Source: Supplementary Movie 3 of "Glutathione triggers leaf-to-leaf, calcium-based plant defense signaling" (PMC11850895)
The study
The authors wound one leaf of Arabidopsis plants, or apply small molecules to its cut edge, and image calcium in the whole plant. They ask whether glutathione (GSH), a small tripeptide, has a role in signalling between leaves, using normal plants and mutants.

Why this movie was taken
It is the GSH treatment of a plant with no added mutation. The whole plant expresses the cytosolic calcium sensor GCaMP3 (green, brighter when calcium rises). Leaf 1 was cut beforehand and left to recover for 30 min; then 5 µL of 100 mM GSH was put on the cut edge. The white arrow labelled "100 mM GSH" marks the treated leaf; other leaves are not numbered. Single panel, young plate-grown plant, epifluorescence stereomicroscope, one image every 2 s. The printed clock runs from 0 to 600 s, with 0 s the time of application. No scale bar is visible.

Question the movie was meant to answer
Does cytosolic calcium change anywhere in the plant after GSH is added to the wound of leaf 1, and if so, where and when?

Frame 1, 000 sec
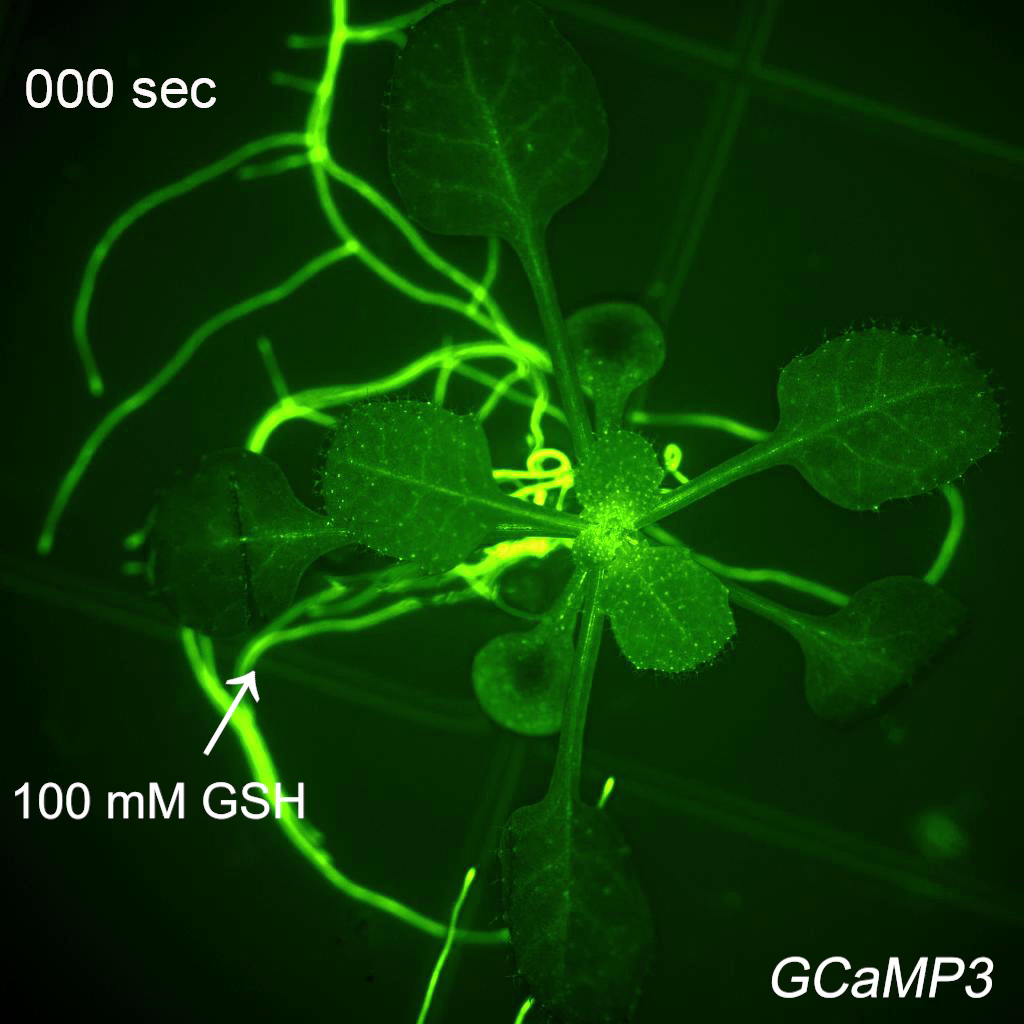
This young Arabidopsis rosette is a set of leaves wired together by veins: each blade drains through its midrib and petiole into the short stem, where the vascular strands of leaves, shoot apex and roots meet. At rest, pumps keep cytosolic calcium low by moving it into the cell wall space, vacuole and ER. In other work, wounding releases glutamate, which opens glutamate receptor-like (GLR) channels, and calcium waves then run along the veins to leaves sharing vascular connections. GSH contains a glutamate residue and can act on GLRs, so adding it to an old cut asks whether the molecule itself can start such a signal, separately from fresh damage.

The plant appears to be in its starting state. Leaf 1 carries the cut as a dark line across its blade, with its midrib still running to the petiole, so a route to the rest of the plant probably remains. GCaMP3 is dim in the expanded blades and two cotyledons, with only faintly brighter veins and no bright front spreading from the cut. The roots and crowded young leaves at the centre are brighter, but one frame cannot separate higher calcium from more sensor, thicker tissue or autofluorescence, so later changes must be judged against each organ's own baseline.

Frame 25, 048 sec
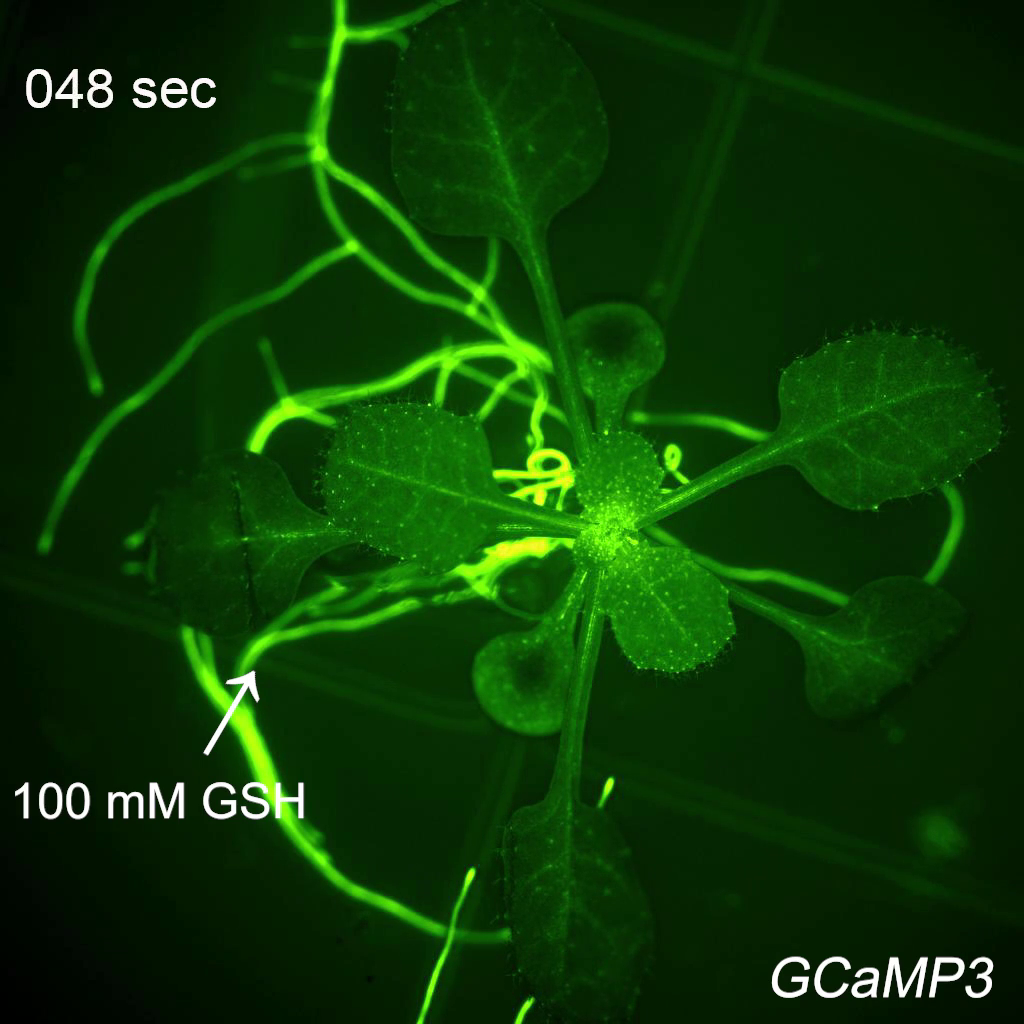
The plant's cytosolic calcium stays at rest through 48 s. GCaMP3 in leaf 1 remains dim on both sides of the cut and along the midrib, and the other blades, petioles, cotyledons and young central leaves hold their own baselines, with no front leaving the wound. The wound is therefore not spontaneously restarting a visible signal after its 30 min recovery, and calcium pumps are probably keeping pace with any small leak.

This silence may not yet be a response to GSH. A blurred vertical band now crosses the roots above leaf 1, probably an out-of-focus pipette tip, so the slight root dimming there is shading rather than falling calcium. If so, the drop is only now reaching the cut, and the clock's zero precedes actual contact. In that case these 48 s serve as the untreated baseline, and any delay should be counted from about now; otherwise, GSH has been present without a visible calcium rise.

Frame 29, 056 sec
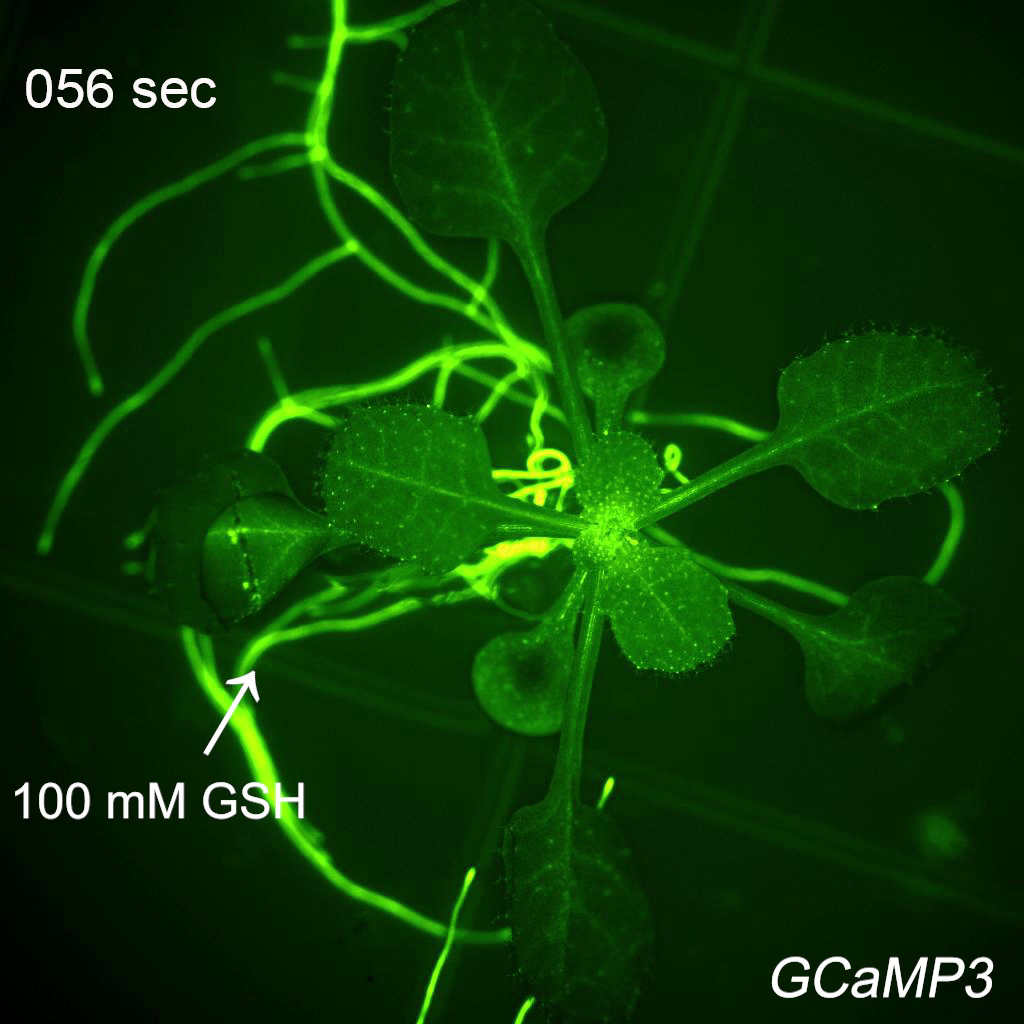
Leaf 1 is probably starting a local calcium response now that GSH has reached its wound. The pipette tip touches down at about 50-52 s and is gone by 56 s, confirming that earlier frames were an untreated baseline and that delays should be counted from contact. Within about 4 s, GCaMP3 brightens in spots along the cut, in the midrib and across the blade on the petiole side.

The cut exposes cell walls and vein ends that the cuticle otherwise seals, so cells there should meet GSH first; GLR-type channels could admit calcium that quickly. Diffusion alone would not carry GSH across the blade so soon, so the broader glow needs rapid vein transport or propagation, or is partly the drop acting as a lens, since its curved edge bounds much of it. Touch, acidity or osmotic shock could also contribute. The other leaves remain at baseline, so no systemic signal is visible yet.

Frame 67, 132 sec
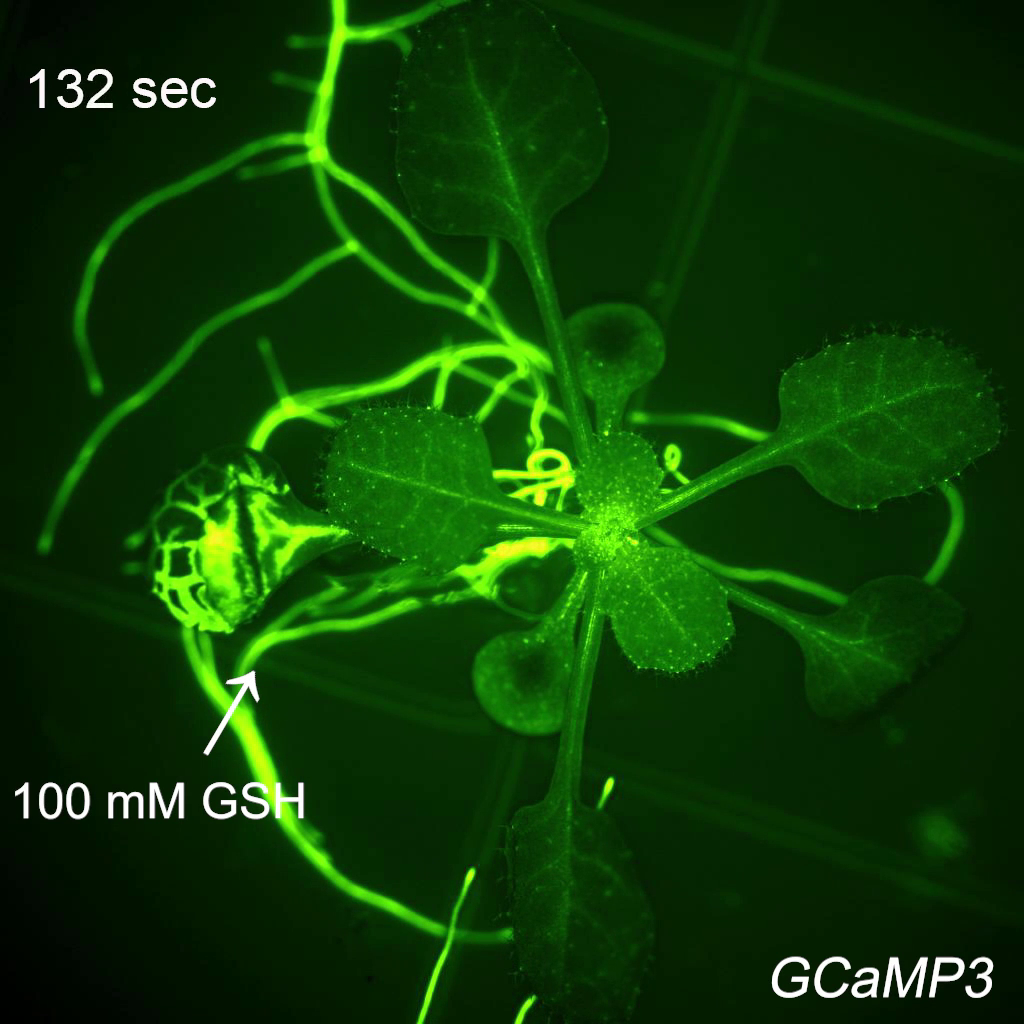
Leaf 1 is now mounting a strong calcium rise that follows its veins, so the response to the GSH drop is no longer just a glow around the cut. GCaMP3 brightens first in the cut edges and in patches just tipward of them, then from about 90 s the tip-side vein network lights up from one margin to the other while the areoles between veins stay dark. The petiole side lags: its glow jumps as the drop lands, stays level for about 40 s, and only then climbs, with the midrib and side-vein stubs strong after about 106 s and bright to the visible leaf base by 132 s. The early glow there was therefore mostly the drop's optics.

The vein pattern argues against simple surface wetting. Cut xylem may be drawing GSH tipward with transpiration. Movement toward the petiole runs against that normal flow, but a drop on cut xylem can also be pulled backward by other transpiring leaves; in wounded cotyledons elsewhere, a tracer dye and the calcium wave travelled alike in both directions along the veins (PMC9586480). Bulk flow and cell-to-cell relay both remain possible. The neighbouring blade hides part of the exit route, and about 80 s after contact the other leaves remain at baseline.

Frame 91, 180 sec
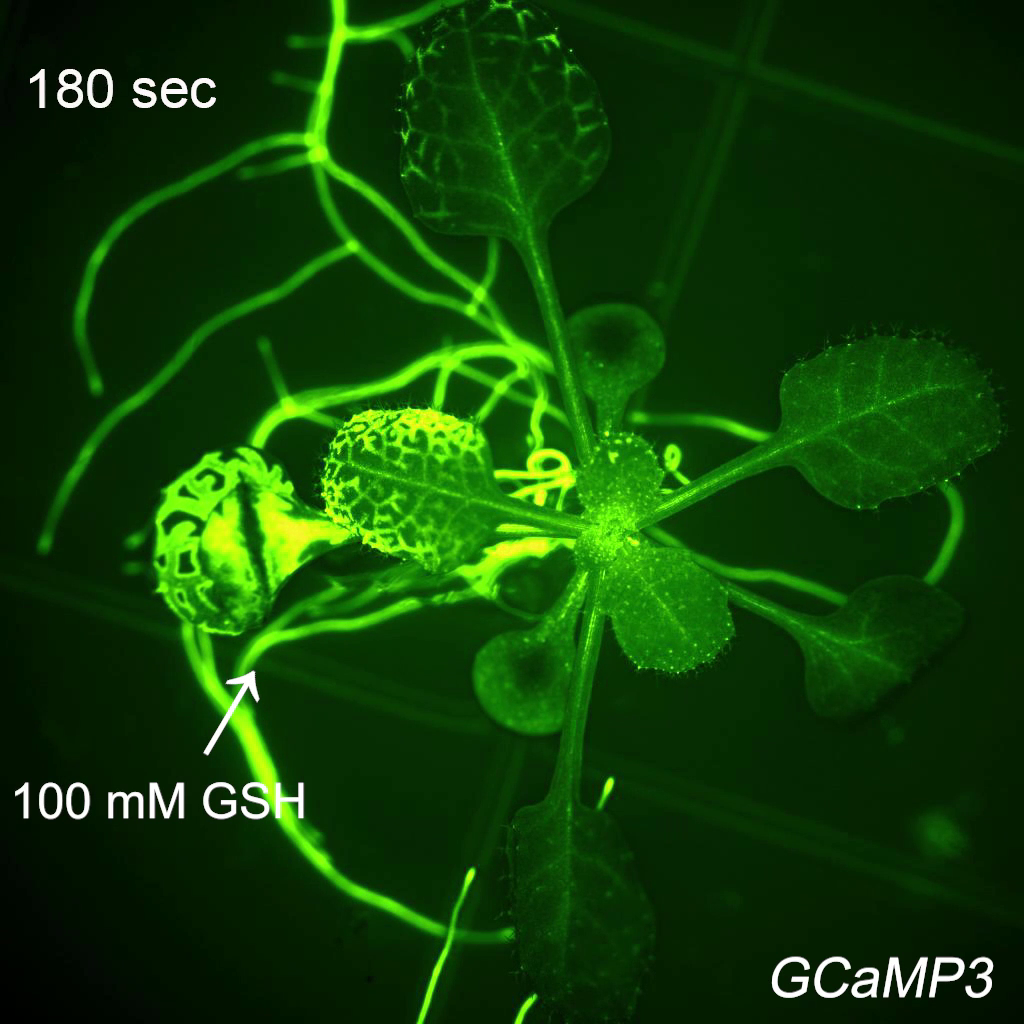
The calcium response has now become systemic: two intact expanded leaves and a tiny young leaf at the shoot apex raise cytosolic calcium while most of the rosette stays at baseline. In the blade overlapping leaf 1, GCaMP3 brightens at one margin by about 158 s, roughly 106 s after contact, then spreads around the edge and inward through the minor veins. A second leaf, not touching leaf 1, follows by about 168 s, also margin-first, so contact alone cannot explain the spread. The tiny apical leaf lights one spot and its marginal teeth at nearly the same time, about 164-172 s. Leaf 1 itself keeps filling in on the petiole side, while parts of its first-lit tip-side veins already dim and leave bright rims around the areoles, as if the pulse is moving from vein into mesophyll.

The responding leaves' midribs hardly brighten and the second leaf's petiole strand rises only faintly, with no bright front running ahead of the blade. Perhaps xylem carries GSH or a secondary signal, or a pressure change, to the vein endings, though calcium deep in thick petioles could be hidden. The selectivity fits the known vascular connections between certain leaves, but cannot be confirmed without leaf numbers.

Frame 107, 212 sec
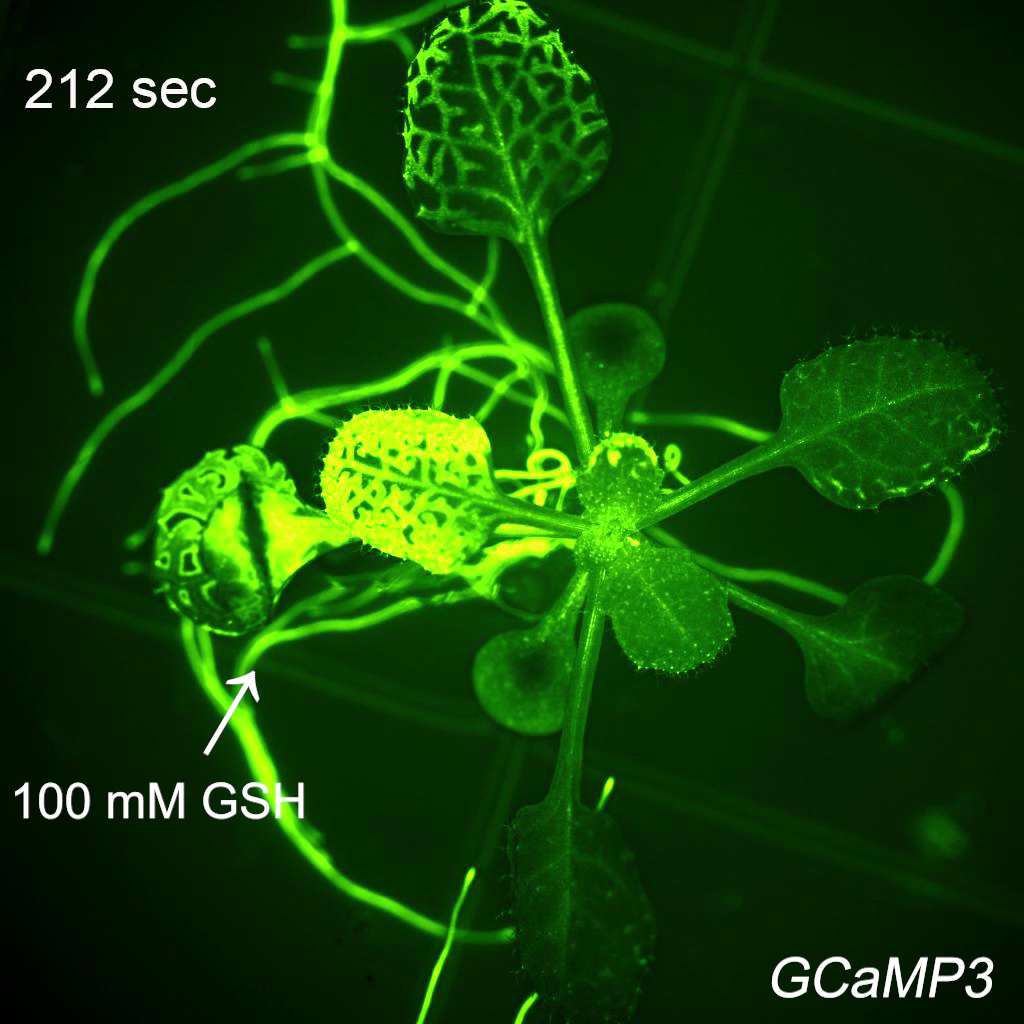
The calcium response is recruiting more of the rosette and moving from veins into the surrounding mesophyll. In the blade overlapping leaf 1, GCaMP3 widens from the vein network until it fills most areoles, probably as calcium or its trigger passes from vein-associated cells to their neighbours. The second responding leaf lights its minor veins inward from the margin across the whole blade. The tiny apical leaf turns its marginal spots into a continuous bright rim, and a third expanded leaf, opposite leaf 1, joins at its tip and edge by about 190-200 s. By 212 s the first faint patches also show near one margin of a fourth expanded leaf. The remaining expanded blade and the cotyledons stay near baseline, so the earlier selectivity was partly a difference in timing.

Repeated margin-first onset favours delivery through xylem to vein endings, though it does not identify the cargo. The second leaf's petiole strand now climbs steeply, reaching half its rise by about 190-210 s while the midrib above it is still low. In leaf 1, tip-side veins keep dimming as bright rims close in around the remaining dark areoles, so a local pulse moves off the veins while pumps probably clear calcium behind it; the petiole side stays high.

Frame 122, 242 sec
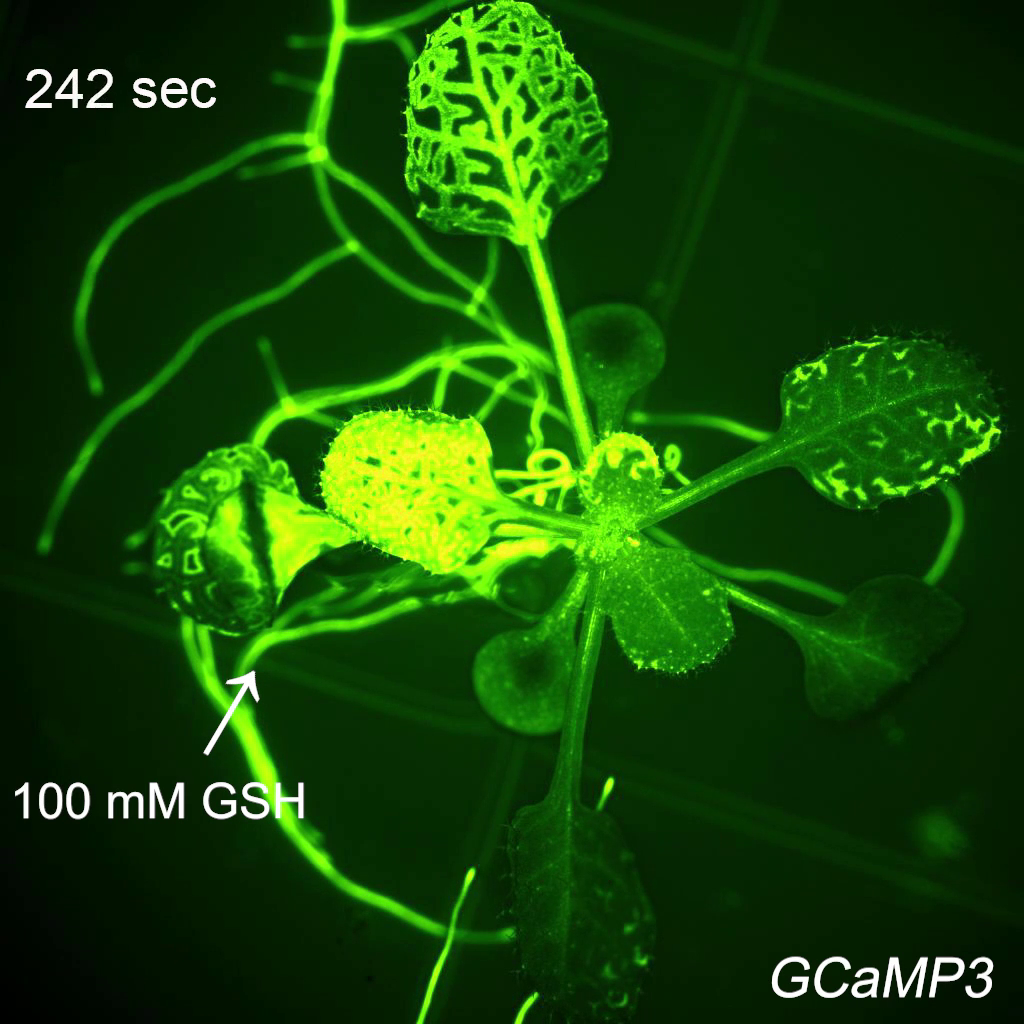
The calcium response now spreads through a fourth expanded leaf and the younger leaves, while the main veins of an earlier responder light up. In the second responding leaf, GCaMP3 brightens strongly in the midrib and basal side veins from about 216-228 s, after its minor veins and also after its own petiole strand. Transpiration probably concentrates the trigger at vein endings first, with cells around the large veins reaching threshold later. Because the petiole rose before the midrib, a calcium relay running back from blade to petiole is unlikely.

The third leaf switches on as separate islands along its margin that multiply inward without a matching surge in its petiole. The fourth, opposite the second, strengthens similar marginal patches. A half-grown young leaf between the fourth and the rounded leaf gains its own spots at the margin from about 222-232 s, and a primordium at the shoot apex brightens too. Such islands suggest that vein endings respond independently to something delivered, rather than to one continuous wave through the tissue.

The rounded leaf behaves differently: its blade is still quiet, but its petiole strand brightens on the stem side by about 232-242 s. The overlapping blade fills nearly all its areoles, leaf 1's tip-side veins keep dimming, and both cotyledons remain silent.

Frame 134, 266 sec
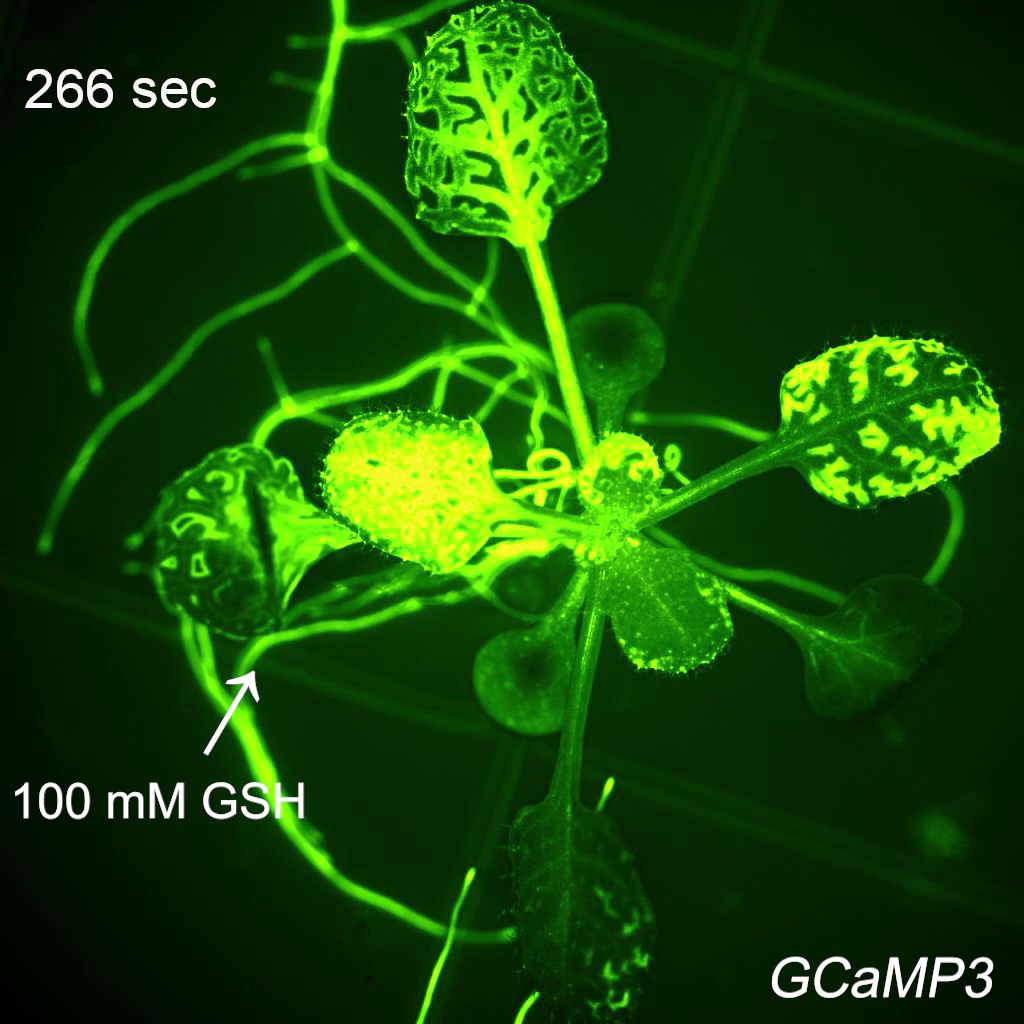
The third and fourth leaves are amplifying their calcium response from scattered starting points, while earlier responders begin to recover. In the third leaf, GCaMP3 islands brighten, widen and branch along minor veins, and new ones appear deeper in the blade. By about 258-266 s they merge at the tip and basal margin, yet the midrib stays dark beside them. This fits a trigger unloading at vein endings, followed by short-range spread into neighbouring cells, perhaps by diffusion through walls or by calcium relay. The fourth leaf repeats the pattern more weakly, mainly along one margin, and the half-grown leaf adds marginal spots.

The rounded leaf's petiole strand brightens strongly on the stem side and then toward the blade, where the first faint vein segments appear at about 262-266 s. Here the signal seems to enter along the petiole, either as a relay or as vein cells answering trigger moving past them.

Leaf 1's petiole side now dims. Part of this is a sudden drop in brightness at 262 s, when the GSH drop loses its curved edge and spreads or soaks in, but the decline continues afterwards. The second leaf's outer minor veins fade while its midrib and petiole stay high, and the overlapping blade starts to clear at its edge. Recovery thus roughly follows order of onset, probably through calcium pumping plus channel desensitization. The cotyledons remain silent.

